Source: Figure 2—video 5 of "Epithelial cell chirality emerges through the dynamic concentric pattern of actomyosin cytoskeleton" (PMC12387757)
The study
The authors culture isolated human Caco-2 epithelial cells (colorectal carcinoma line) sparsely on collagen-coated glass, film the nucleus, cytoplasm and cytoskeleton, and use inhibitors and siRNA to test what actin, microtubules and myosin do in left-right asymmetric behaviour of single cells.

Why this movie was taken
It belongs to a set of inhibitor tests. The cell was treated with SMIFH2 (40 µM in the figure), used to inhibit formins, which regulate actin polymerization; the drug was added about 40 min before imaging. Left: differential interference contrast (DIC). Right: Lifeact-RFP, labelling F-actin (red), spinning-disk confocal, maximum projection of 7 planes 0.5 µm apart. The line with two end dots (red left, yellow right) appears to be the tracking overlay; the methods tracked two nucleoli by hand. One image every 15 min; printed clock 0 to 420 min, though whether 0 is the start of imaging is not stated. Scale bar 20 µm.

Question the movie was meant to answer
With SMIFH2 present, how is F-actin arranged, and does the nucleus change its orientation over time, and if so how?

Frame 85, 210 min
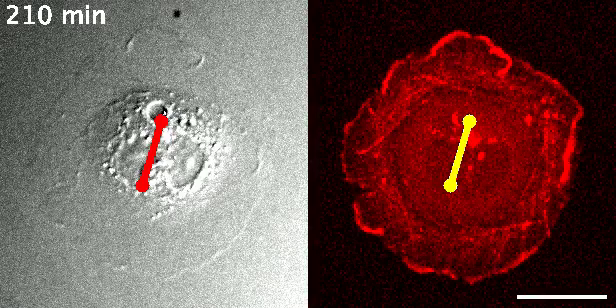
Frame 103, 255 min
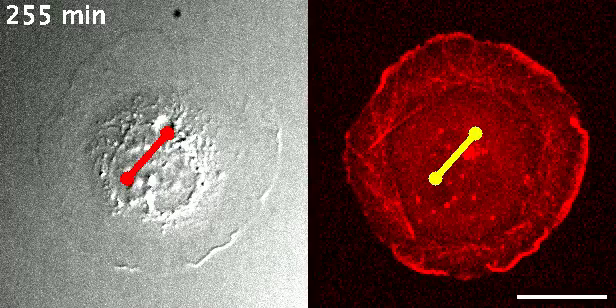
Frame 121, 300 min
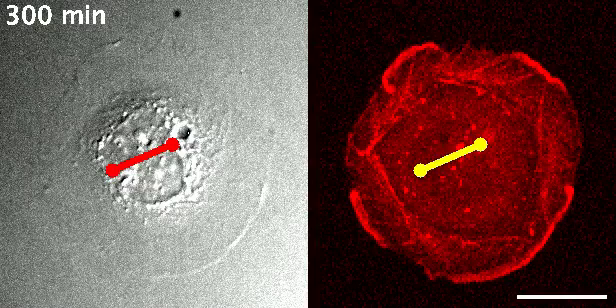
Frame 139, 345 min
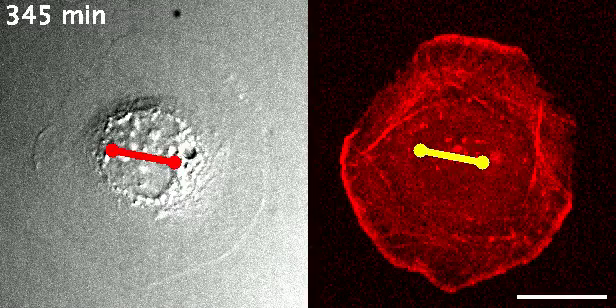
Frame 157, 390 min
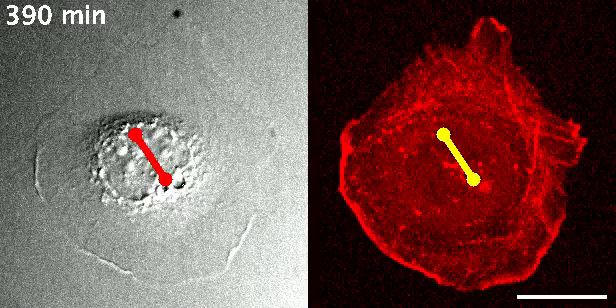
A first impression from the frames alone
Late return of fine radial filaments together with faster turning could mean the drug effect is fading. Seen: turning is fast early, slow from 195 to 315 min (about 8° per 15 min by the line), then roughly doubles. From 315 min fine, densely spaced radial filaments appear on one lamellar flank and later on neighbouring ones; at the start there were only a few widely spaced bundles. Inference: this time course fits an inhibitor acting gradually and then losing activity over hours, as well as it fits spontaneous change. If so, the movie averages over different degrees of inhibition, and persistence of rotation is weaker evidence about formins. The early fast phase began after about 40 min of drug, so slow onset would also be needed.

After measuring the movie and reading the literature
Formin-drug actin signature lost in one cell
In one cell treated once with a formin inhibitor, the few thick radial actin bundles that mark the drug's effect disappeared by about four hours and bundles parallel to the edge took over, which could mean the drug was wearing off, but this was not tested and does not explain why the nucleus later turned faster.

What is missing comes first: no file shows repeat dosing, washout, or a second SMIFH2 cell followed for hours, so whether the drug faded is untested. Everything below about the time course is one cell.

The late speed-up is there. The drawn line turns 7.9±0.9° per 15 min at 195-315 min and 15.3±1.9° afterwards, always clockwise. A droplet beside the nuclei, read by eye, rises less, from about 9° to 13°. The earlier slowing is less secure, because the tracked landmarks were changed between 180 and 195 min.

The filaments do not simply return. The strong, sparse radial bundles that the authors use to describe the SMIFH2 cell are clearest at the start and mostly gone by 270 min, while bundles parallel to the edge appear. The radial index falls from 0.77 to about −0.5, and falls in 27 of 27 filter settings, without such a shift in the control. Three of three scorable movies without SMIFH2 never show this switch. Results against it: the outer lamella stays short of the control value, the narrow filter shows no whole-cell change, and weak spokes are as many late as early. Fine spokes do appear late on the upper flanks, on rough edges without a ruffling rim; I read them mainly as retraction fibres, an inference.

Loss of the drug's own signature fits fading, on different evidence and an earlier schedule than the reader proposed. Intracellular inactivation of SMIFH2 over hours, prevented by refreshing, is published for other cells. But the chiral tilt of control fibres does not clearly return, and spontaneous change is nearly as likely.

The speed-up does not follow from fading. It comes about two hours after the actin change, and speed is lowest just after that change. In the paper ten SMIFH2 cells are faster than control in hours 5-10. Two of three tracked non-SMIFH2 cells drift two- to threefold, but downwards, so no matching doubling was counted.

The paper plots rotation over both halves, but in what I read not fibre pattern over time; its SMIFH2 panel matches this movie's first image. The formin conclusion does not rest on this movie alone: DIAPH2 and DAAM1 knockdown leave speed unchanged.

Next test: re-dose every two hours beside vehicle and washout, scoring radial index and speed in many cells.

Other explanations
1. Spontaneous remodelling or ageing of this one cell with the drug still active: about 40% for actin, about 60% for the speed-up. For: n=1; 2 of 3 tracked non-SMIFH2 cells drift two- to threefold in speed; untreated cells' traces bend at different times (Fig. 1B). Against: 0 of 3 scorable non-SMIFH2 movies make the actin switch; the drift seen was slowing, and no doubling was counted.
2. Late fine spokes are retraction fibres or bundles at edges losing their ruffling rim: about 65% for those structures. For: checks. Against: some texture lies inside the lamella; local edge change does not correlate with roughness (rho −0.13, p=0.16); no adhesion marker.
3. Continuing SMIFH2 action that speeds late rotation: about 25% for the speed-up. For: Fig. 2D. Against: this cell loses the drug's fibre pattern.
4. Tracking change: shown at 180-195 min; unlikely at 315 min, though the droplet says the rise is smaller than the line shows.
5. Bleaching, focus or display: under 10%; early contrast is somewhat higher, signal steady after 180 min, control shows no index drift.

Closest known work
Nearest: PMC5386218 (opened). One dose of SMIFH2 in U2OS/HCT116 gives loss and regrowth of actin and microtubules, stress fibres at 2 h, lamellipodia or filopodia-like protrusions at 4-8 h, recovery by 16 h; refreshing every 2 h makes it persistent; attributed to intracellular inactivation. Same: an actin phenotype that changes over hours after one dose. Differs: 25 µM per the review PMC10218792, other lines, no radial-to-tangential index, no nuclear rotation. Left as new: the timing and form of the change in one Caco-2 cell.
PMC10218792 (opened): review calling cell effects reversible and transient.
PMC8121067 (opened): SMIFH2 inhibits myosins and retrograde flow; an alternative target, no hours-long fading in passages read.
PMC6432717 (search result only): actin pattern succession in confined cells.
PMC12387757 (source, opened).

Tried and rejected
DIC polar correlation for rotation: too noisy. Coarse line filter alone could miss fine spokes; a narrow filter with injected lines was added and does not show the whole-cell switch. Robustness over 27 settings supports the direction but not full convergence in the outer band. Late change of tilt sign not upheld by oblique balance. DAAM1 fibre scores discarded as noise, over 200 per mille flagged. Edge change against roughness: no correlation.

